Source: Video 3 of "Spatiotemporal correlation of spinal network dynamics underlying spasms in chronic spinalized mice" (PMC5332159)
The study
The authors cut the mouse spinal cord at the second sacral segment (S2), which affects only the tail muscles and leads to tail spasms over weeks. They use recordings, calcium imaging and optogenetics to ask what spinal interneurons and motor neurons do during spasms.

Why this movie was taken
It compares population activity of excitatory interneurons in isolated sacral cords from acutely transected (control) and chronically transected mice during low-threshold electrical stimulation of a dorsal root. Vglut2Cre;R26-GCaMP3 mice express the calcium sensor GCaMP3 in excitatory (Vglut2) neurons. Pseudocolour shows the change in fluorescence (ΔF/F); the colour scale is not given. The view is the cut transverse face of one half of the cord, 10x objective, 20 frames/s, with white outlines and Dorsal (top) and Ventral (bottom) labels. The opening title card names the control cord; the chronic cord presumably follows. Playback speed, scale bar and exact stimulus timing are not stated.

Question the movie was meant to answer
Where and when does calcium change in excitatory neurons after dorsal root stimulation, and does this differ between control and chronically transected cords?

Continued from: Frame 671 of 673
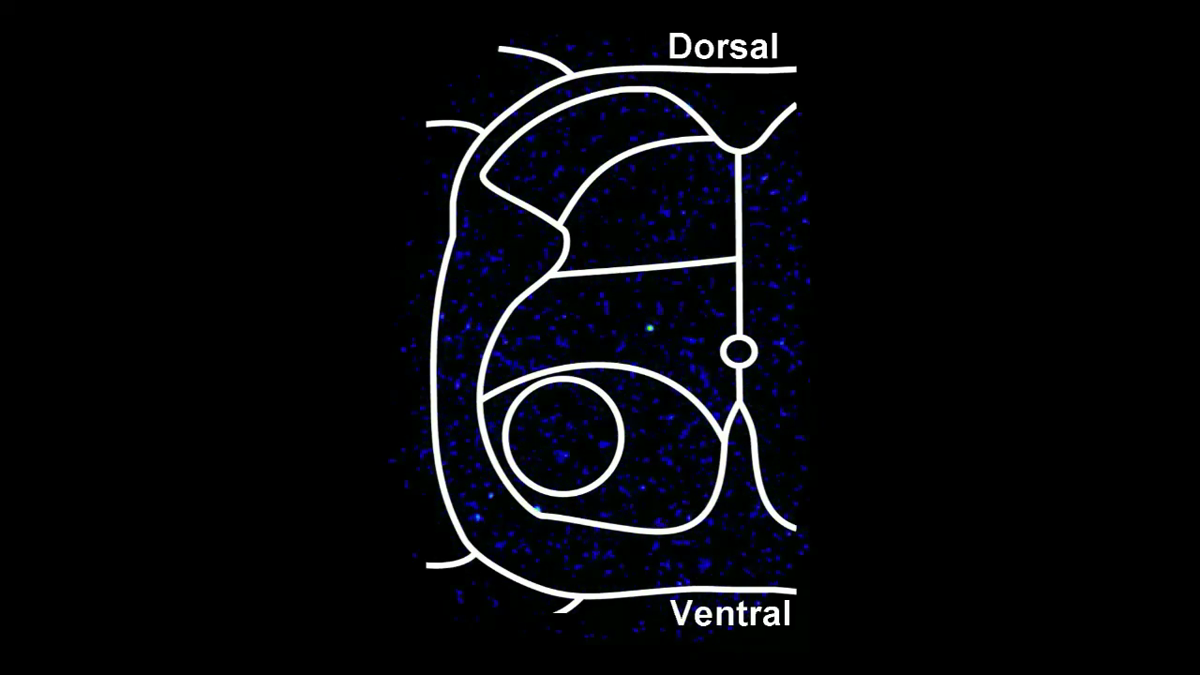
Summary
Sensory axons in the dorsal root excite Vglut2 interneurons, which relay input toward motor neurons; GCaMP3 reports the calcium that enters as these interneurons fire. Real time is uncertain, so I give frames. The control cord's ΔF/F drifted down in all regions, then responded weakly in the lateral superficial dorsal horn and root entry, starting at about frame 127 just before its marker (131-145), peaking near 137 and gone by about 153. No ventral signal followed before its recording ended at about 259. The lesioned cord first showed a modest, transient intermediate rise during its marker (413-429), peaking at 421-423. Its dorsal Vglut2 neurons then surged from 433, peaked near 453 around the superficial-deep border, and declined smoothly to background by about 549. A brief ventral burst, strongest in the ventrolateral part of the probable motor nucleus, began at 567, peaked at 569-571 and mostly ended by 591. The network was otherwise quiet at 671. Weakened inhibition, recurrent excitation or slow inward currents could explain the larger dorsal response, but the movie cannot separate them, and slow calcium clearance prolongs its tail.

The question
Partly. In the control, calcium rises briefly and weakly in the lateral superficial dorsal horn and root entry (127-153). In the lesioned cord it rises first in the intermediate zone (417-423), then strongly and for longer across the superficial and deep dorsal horn (433 to about 549), with a late ventral burst (567-591). The two cords shown therefore differ clearly in the extent and duration of the dorsal signal. The ventral burst cannot be compared: it came about 154 frames after marker onset, and the control was shown for only about 128. Whether the cords differ in strength depends on matched colour scales, expression and stimulus intensity. One sweep from each cord cannot show that chronic injury caused the difference, exact latencies are unavailable because the marker is approximate and the control runs slower at first, and the ventral burst may be spontaneous.

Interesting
1. The ventral burst rose abruptly in the probable motor nucleus after a quiet gap, with only slight intermediate brightening. It could be delayed polysynaptic drive or spontaneous bursting. I am confident it occurred but unsure of its trigger. Repeated trials, unstimulated sweeps, equally long control recordings and ventral root recording would test whether it follows the stimulus and accompanies motor output.

2. The lesioned dorsal signal began about 20 frames after marker onset and kept growing after the marker ended. This could mean sustained firing from recurrent excitation or NMDA receptor currents; in rats a single sacral root pulse evokes an NMDA-dependent depolarisation of about 1 s in motor neurons after either acute or chronic injury (PMC4026713). Marker error and sensor lag remain possible (moderate confidence). Patch recordings during imaging, NMDA receptor block, and restoring inhibition would help separate these.

3. The focus moved dorsally as the dorsal signal began to decline, from the superficial-deep border (437-453) to the outer superficial horn (by about 481), because the deep horn faded faster at first. All dorsal regions then decayed in parallel, halving about every 13 frames, which argues against afferents that recover more slowly. Longer superficial firing or faster deep clearance could explain the shift; movement could mimic it (moderate confidence). The control's root-edge signal is also doubtful as afferent calcium, since a similar one appears when only inhibitory neurons should carry the sensor. Expressing GCaMP only in sensory neurons, then blocking glutamate receptors, would distinguish afferent from interneuron calcium.

